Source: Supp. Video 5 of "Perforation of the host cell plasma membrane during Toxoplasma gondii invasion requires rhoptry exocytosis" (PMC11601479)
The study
The authors use patch clamp and fast two-colour fluorescence imaging to follow the host cell plasma membrane while T. gondii parasites interact with it, and compare parasites depleted of different proteins.

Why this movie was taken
It is a close-up example from the live assay. Human foreskin fibroblasts were loaded with the calcium indicator Cal-520 (green, brighter when calcium rises; Fluo-4 if this is Video 3). Probenecid was included with Cal-520 to help retain the dye. Parasites were pre-labelled on their surface with Alexa Fluor 647 anti-SAG1 antibody (red/orange), so each parasite can be followed. The parasite line is not stated. Single panel, merged channels, widefield 60x, 35–36°C. Each original colour pair takes about 0.08 s. Clock runs from 0 to 55.64 s; playback 4x. Scale bar 2 µm.

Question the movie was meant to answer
Does the indicator signal change in the host cell or at the parasite during their interaction, and if so where, when and for how long?

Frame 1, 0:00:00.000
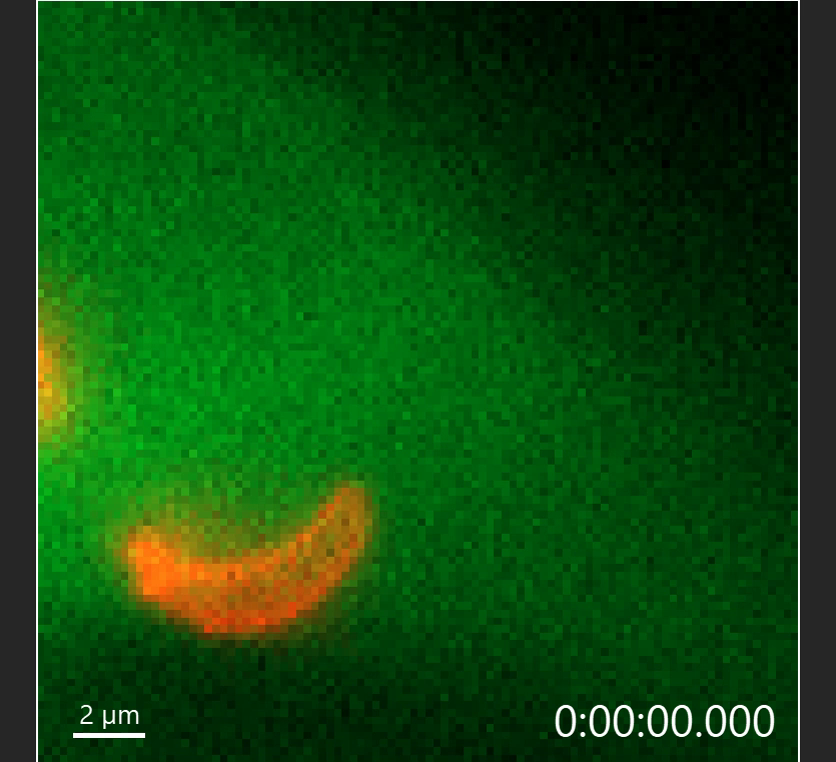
A *Toxoplasma* tachyzoite lies over or against a living fibroblast, and the assay asks whether their contact lets calcium into the host cytosol. Tachyzoites glide on an actin-myosin motor coupled to adhesins that are secreted from micronemes at the apical end. Before invading, they discharge rhoptry proteins into the host cell, a step that other work links to a brief breach of the host plasma membrane. Free calcium is roughly ten thousand times higher in typical medium than in resting cytosol, so even a small, short-lived pore could produce a Cal-520 flash starting at the parasite's apical tip.

At time zero the host appears to be at baseline. Its Cal-520 signal is diffuse and grades smoothly into darkness, probably following cell thickness, with no distinct hotspot at either end of the parasite. Anti-SAG1 outlines an intact, curved parasite about 7 µm long, with no constriction that would suggest a moving junction, the ring a parasite squeezes through during entry. One end carries a stronger label, perhaps from membrane tilt or accumulated antibody, but this alone does not identify the apical end. A second labelled parasite sits partly out of view. Whether either is attached or gliding cannot be judged yet.

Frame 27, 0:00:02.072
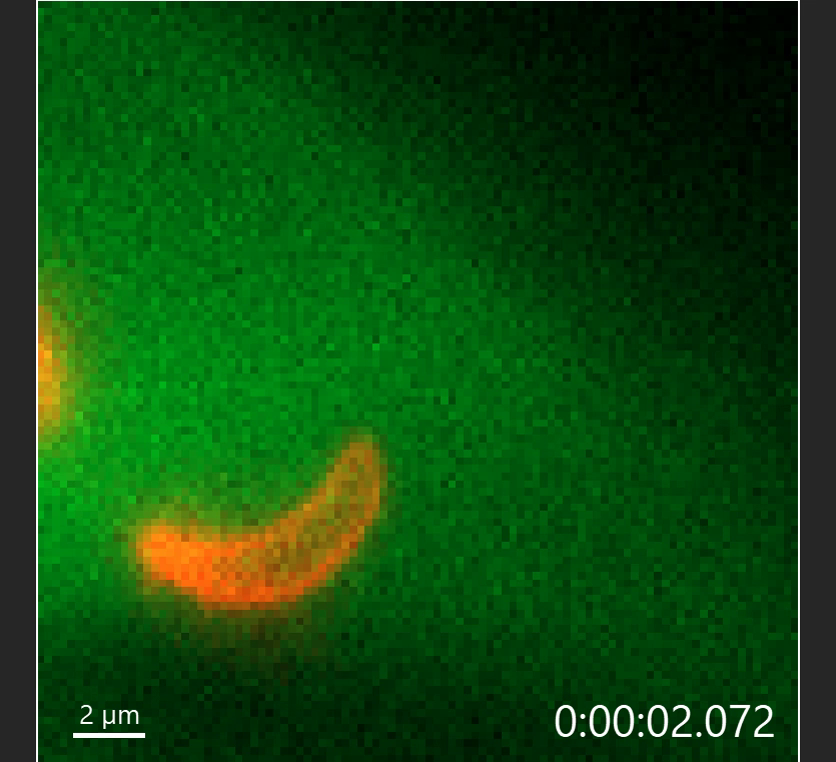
The parasite is moving under its own power, almost certainly gliding. It advances along its own curve with the weakly labelled end leading, and that tip gains about 1.3 µm, slowly at first (roughly 0.5 µm/s) and then at about 0.8 µm/s. The rear shifts only about 0.4 µm, so the body also pivots, as expected if adhesion holds some parts of it more firmly than others. Its neighbour barely moves, which argues against flow or stage drift.

In tachyzoites, myosin A pulls adhesin-bound actin rearward, so the apical end leads. The weakly labelled tip is therefore probably apical, where rhoptries would discharge. SAG1 becomes slightly fainter over the front half while the rear stays bright, which fits rearward sweeping of antibody-bound surface, as seen in parasites moving through gel, where the antibody is shed behind them as a trail (PMC9839348). Tilt or rolling into focus could look the same.

The host's Cal-520 signal stays flat around the advancing tip, so movement across the host has not yet been accompanied by a detectable calcium entry.

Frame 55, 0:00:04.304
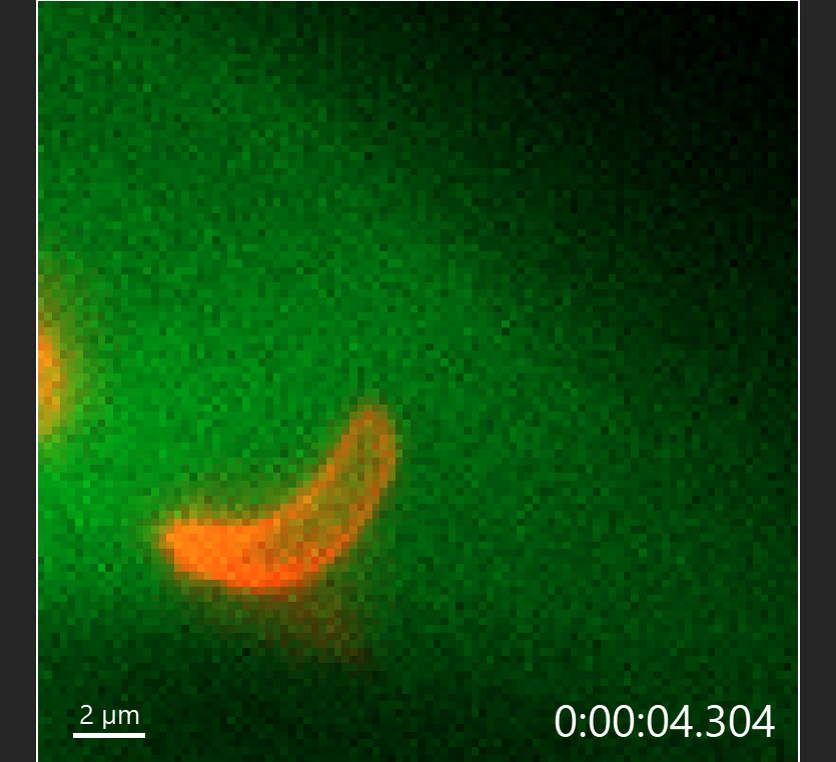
The parasite keeps gliding but is slowing sharply. Its thin leading tip advances at about 0.8 µm/s until roughly 2.9 s, then creeps forward at only about 0.2 µm/s. The rear follows and also slows, so the whole body is losing speed with little change in its curve. Tachyzoites glide in bursts, so the motor-adhesin drive may simply be pausing. The tip could also be gripping the host more firmly, as happens before invasion, but slowing alone cannot tell these apart.

Anti-SAG1 stays dense at the rear and thin over the front half, which still fits rearward sweeping of labelled surface, with tilt as an alternative. A faint SAG1 haze has grown beside the convex flank, perhaps shed antibody-bound material or another parasite out of focus.

Host Cal-520 remains flat around the tip, and no constriction rings the body. Thus neither a detectable membrane breach nor entry has accompanied the slowdown.

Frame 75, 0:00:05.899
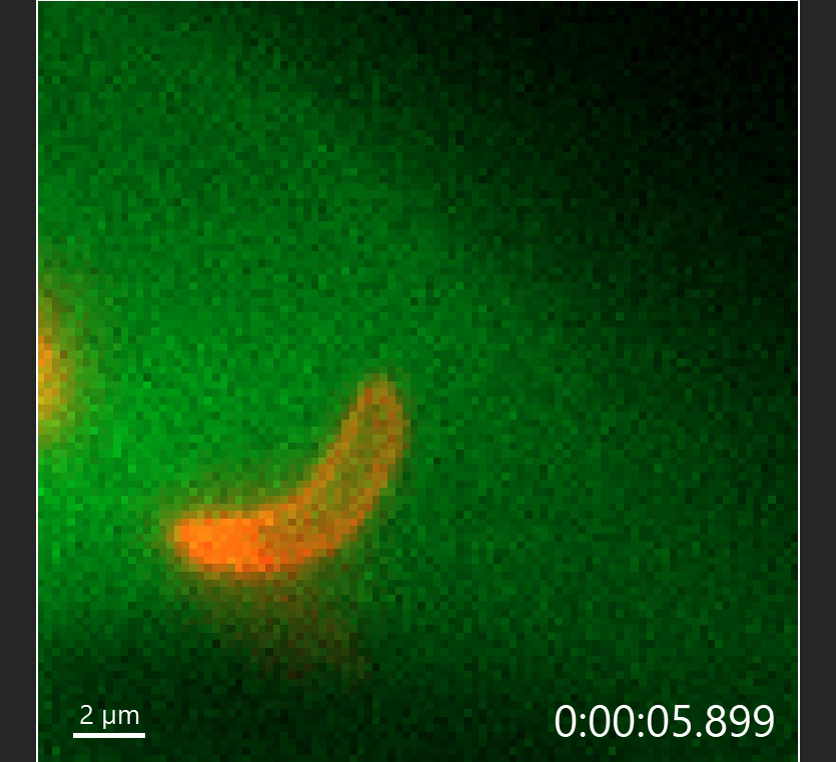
The parasite is still gliding, so the earlier slowdown was neither a full stop nor a lasting arrest. Its tip advances about 0.75 µm in a fairly even creep of roughly 0.5 µm/s. The rear moves about half as far, and the body lengthens and straightens slightly. The motor is probably still pulling against adhesions that hold the rear back, although tilt toward the focal plane would also make the body look longer.

Dense anti-SAG1 retreats to about the rear third, with the convex flank fading and a clearer boundary between thin and dense label. This strengthens the case for antibody-bound surface being swept backward as the body advances. In other work, a moving junction also strips surface antibody, so early entry is possible, but no constriction marks that boundary and the front remains outlined by SAG1.

Host Cal-520 stays flat around the tip, giving no sign of a calcium-admitting breach. The SAG1 haze lags behind the advancing body, which fits deposited material or a separate out-of-focus parasite.

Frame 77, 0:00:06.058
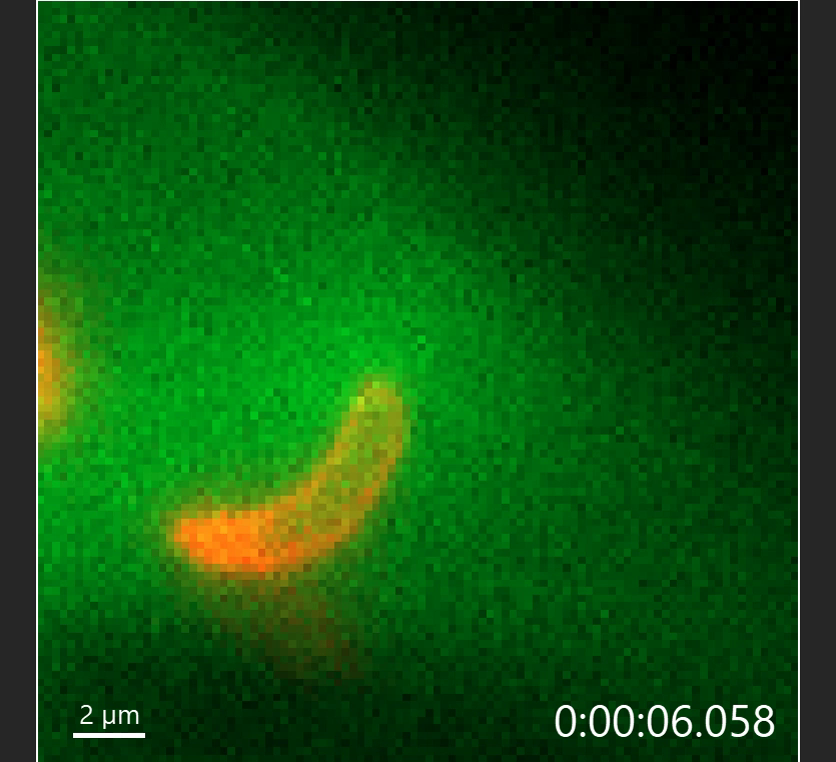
The host has just had a calcium rise centred on the parasite's leading tip. Within 0.16 s, Cal-520 brightens most around that tip and fades over several micrometres, while the distant cytoplasm changes much less. Because the glow extends well beyond the parasite's outline, it is mainly host cytosol; the added signal over the front half probably comes from host above or below it.

The most likely cause is a small breach of the host membrane at the apical end, letting external calcium in. Calcium and mobile dye could diffuse this far in the time available, so a point source fits. Local release from host stores remains possible, since Cal-520 does not reveal where calcium came from.

The site strengthens the case that this tip is apical. The parasite scarcely shifts, but this interval is too short to tell a stop from slow gliding. SAG1 shows no constriction, so the rise precedes any visible entry.

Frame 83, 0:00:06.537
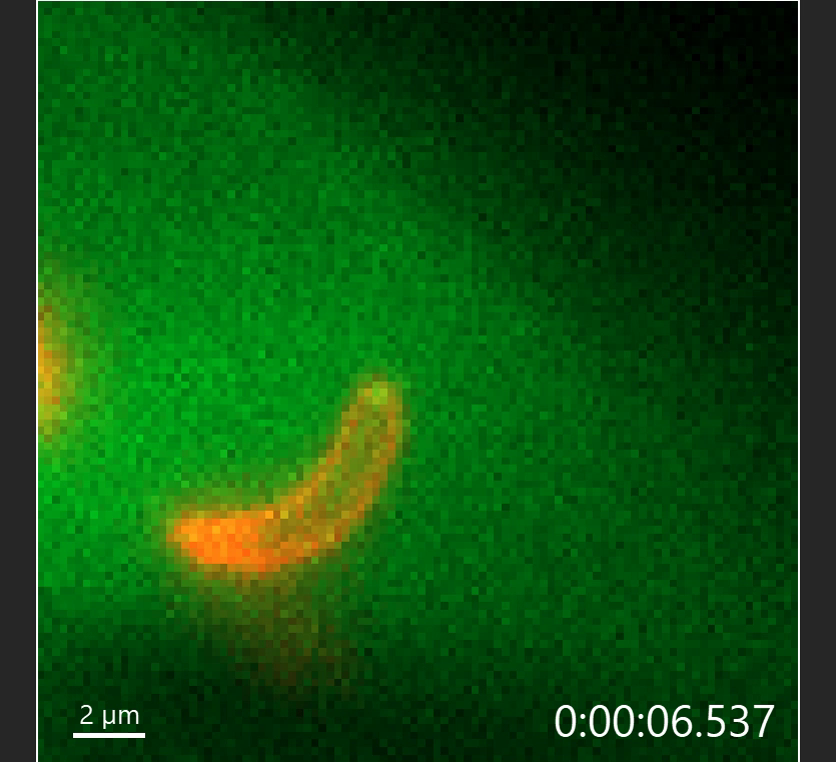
The host's calcium rise is spreading out rather than simply vanishing. Around the apical tip, the Cal-520 excess halves within 0.16 s (from about 44% to 21% above baseline at 1–2 µm) and then declines more slowly. Meanwhile cytoplasm 8–10 µm away is still brightening, from about 6% to 10%. By 6.5 s the steep gradient has flattened into an elevation of roughly 10–15% across the visible host. A delayed rise far away as the peak falls is what diffusion of calcium and calcium-bound dye from one small source would produce, with buffers and pumps still to finish the clearance.

A breach still passing calcium at its initial rate should have kept a strong gradient centred on the tip. The source therefore shut or shrank within a few tenths of a second, which fits a pore that opens and reseals quickly but does not exclude a short release from host stores.

As the flash flattens, a submicrometre Cal-520 spot emerges within the tip's outline and grows through the last two time points. It could be a residual leak, or dye and calcium held at the parasite apex.

The parasite has essentially stopped, with its tip not measurably advancing over 0.48 s. Gliding has therefore paused with the transient, while SAG1 shows no constriction or entry.

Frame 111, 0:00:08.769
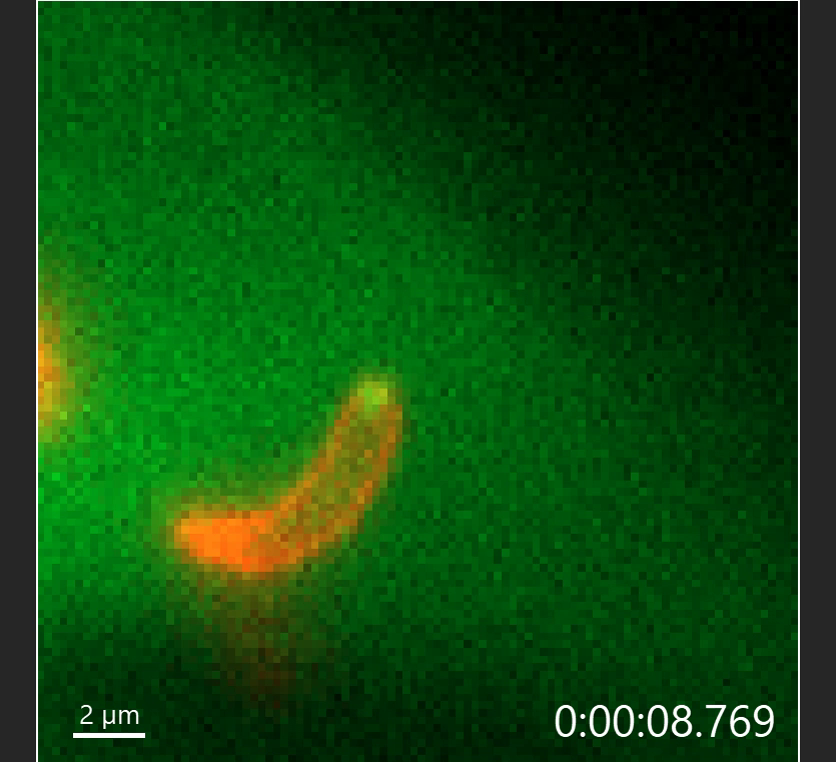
The host is clearing its calcium while the signal confined to the parasite's apex grows. The elevation left by the flash, about 10–15% across the visible cytosol at 6.5 s, falls together near and far from the parasite, to about 5% by 7.7 s and 1–2% by 8.8 s. That near-uniform decline over roughly 2 s fits host pumps and buffers working on calcium that has already spread.

The Cal-520 spot at the apex does the opposite. It about doubles in strength by 7.7–8.0 s, dips near 8.6 s and begins to recover. It stays well under 1 µm across, with no halo in the host, which weakens the idea of a substantial continuing leak, whose calcium and bound dye should spread as the first flash did. More likely, dye and calcium are held in a small compartment: host dye that entered the parasite's apex during the breach, or a pocket of host cytosol or membrane at the contact. A very weak leak remains possible, and Cal-520 brightness alone cannot separate more dye from more calcium.

The parasite has stayed parked for more than 2 s, with a nearly fixed tip that suggests firm apical attachment. SAG1 still outlines the front without a constriction, so entry has not visibly begun.

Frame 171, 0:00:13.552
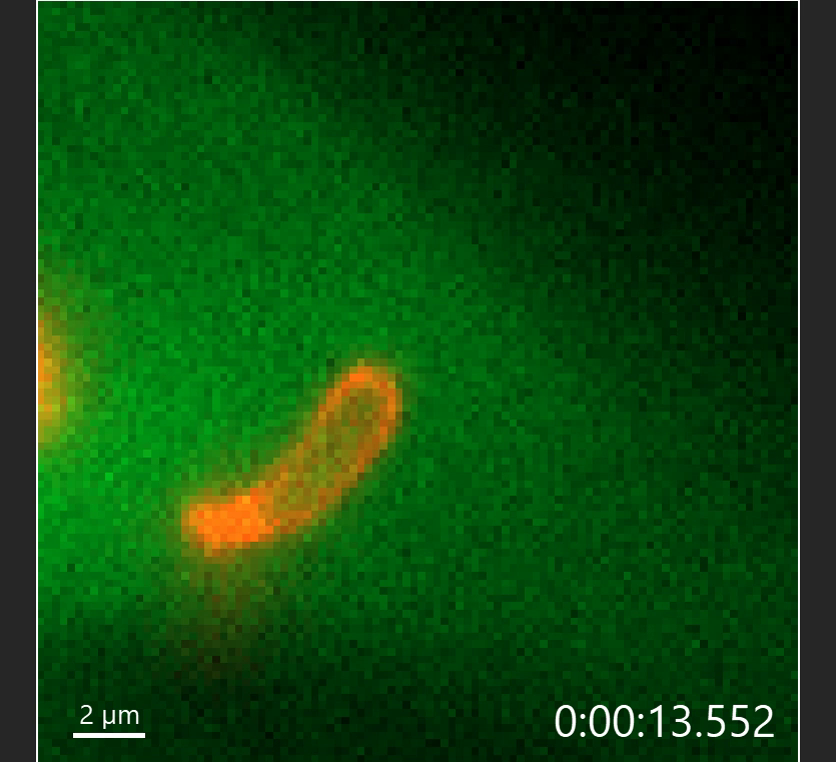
The calcium signal at the parasite's apex ends while surface label begins to gather there. The Cal-520 spot brightens again to a second peak near 9.3 s, falls steeply between 10.5 and 11 s, and then lingers faintly, disappearing by about 13.5 s. It outlasted the host flash by seconds, with no second rise in the surrounding host, which still fits dye and calcium held in a small compartment. Its loss could mean that calcium was pumped or buffered away, or that dye diluted into a larger volume.

From about 9.5 s SAG1 strengthens around the same tip, ending roughly a third brighter, while the middle of the body hardly changes until about 12 s. The tip also becomes blunter. Better focus could contribute, but the timing and place fit the start of a moving junction: the ring is known to shave antibody off the entering surface (PMC9839348), and in companion recordings of entering parasites the label likewise brightens at the apical edge before a dim front emerges. No dim front is visible here yet.

The body straightens and its tip creeps about 0.5 µm, so the attachment allows pivoting. Dense SAG1 remains at the rear. The SAG1 haze swings toward the rear end, arguing against a fixed deposit and for a tethered trail or an out-of-focus body.

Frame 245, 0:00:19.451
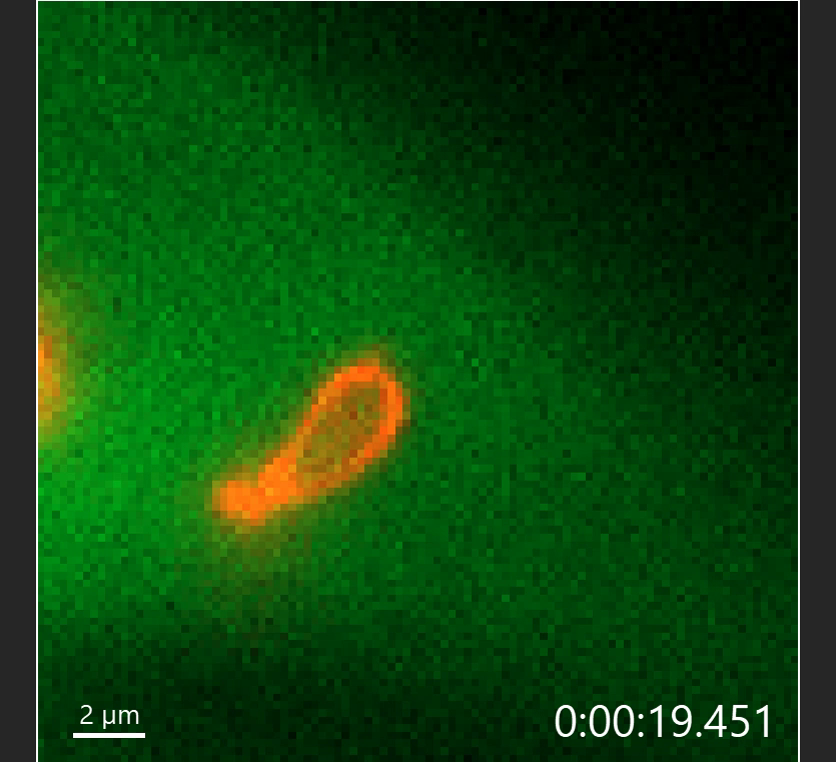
The parasite is probably beginning to enter at its apical end. That end, marked earlier by the calcium spot, stays nearly in place and broadens while the rear is drawn about 1 µm toward it, so the labelled body shortens from roughly 7 to just over 6 µm. The SAG1 crest that formed at the apex stays bright and spreads back over the front half. A junction anchored there would do this: as surface passes through, antibody is pushed onto what remains outside. Shortening then measures entry, and the nearly fixed tip is expected. Contraction combined with tilt could look similar, because no dim, stripped front can yet be seen beyond the crest.

A waist also deepens in the densely labelled rear. It is a poor candidate for the junction, since everything in front of it would already have entered and should be losing antibody, whereas the front is gaining label. It more likely separates the body from antibody-bound surface that gliding had gathered at the rear.

Host Cal-520 shows no second rise. Around the tip it sinks by several percent more than cytoplasm a few micrometres away, as a dye-free parasite pressing into the host would cause, although this is weak evidence. The SAG1 haze follows the rear, favouring a tethered trail.

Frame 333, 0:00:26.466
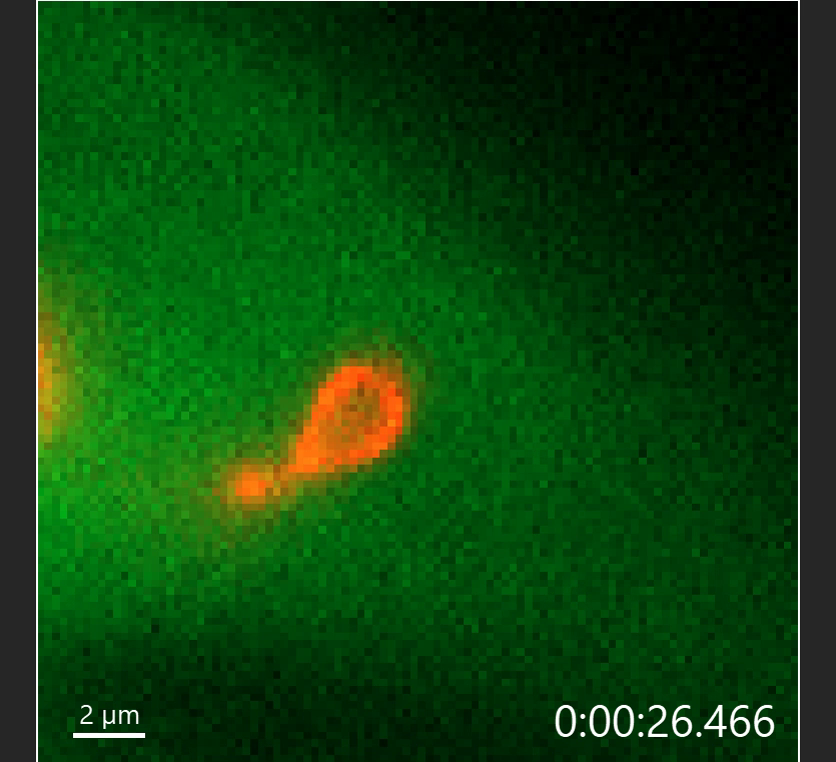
The parasite is now probably entering through its apical end, because a dim front is emerging beyond the labelled crest. From about 22–25 s weak SAG1 appears just ahead of the apical margin and grows, while the opposite flank stays dark. At the same time, label at the apex itself falls and the crest shifts back over the body. In companion recordings of entering parasites, the internalised part shows as just such a dim, antibody-stripped front, while the labelled part outside shrinks and brightens. Tilt of the front out of focus remains an alternative.

The rear waist narrows until, from about 25 s, only a thin SAG1-labelled strand joins a teardrop-shaped body to a dense knob about 1 µm wide. Because entry appears to be happening at the other end, the knob is probably antibody-bound surface being left behind, as swept anti-SAG1 is in gliding parasites (PMC9839348), rather than the last of the body waiting at a junction. Only a cytoplasmic marker could exclude a fragment of parasite.

Host Cal-520 shows no new rise at either end. It keeps dimming around the front faster than elsewhere, which fits displacement of host cytosol, so entry proceeds without another detectable calcium-admitting breach. The SAG1 haze still trails behind the knob.

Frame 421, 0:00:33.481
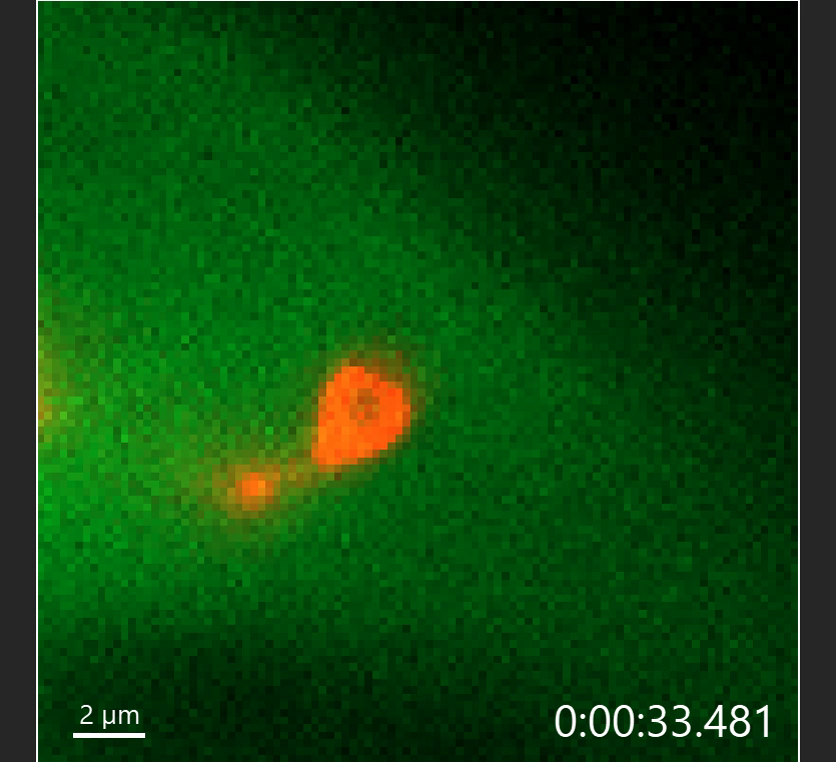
The parasite is pulling away from its rear SAG1 knob while more of its front loses dense label, as expected if entry continues at the apical end. The knob stays almost fixed, while the back of the teardrop withdraws from it, mainly between about 28 and 31 s. The gap grows to roughly 1 µm, spanned by a fainter SAG1 thread. A knob holding much parasite volume should empty into a growing body; instead the densely labelled body shortens by about 0.7 µm and loses nearly a fifth of its area.

The remaining label becomes denser over the middle and rear of that body, with a faint zone persisting ahead of its apical margin. This is the pattern of antibody being pushed back onto a shrinking outside surface at a moving junction. End-on tilt or compaction could add to the brightness, but would not by itself explain why the apex stays weak. The knob and thread fit surface material shed behind the parasite, although the thread has not clearly broken and enclosure by host membrane cannot be seen.

Host Cal-520 shows no focal rise at the body or thread, so this separation brings no detectable new calcium entry.

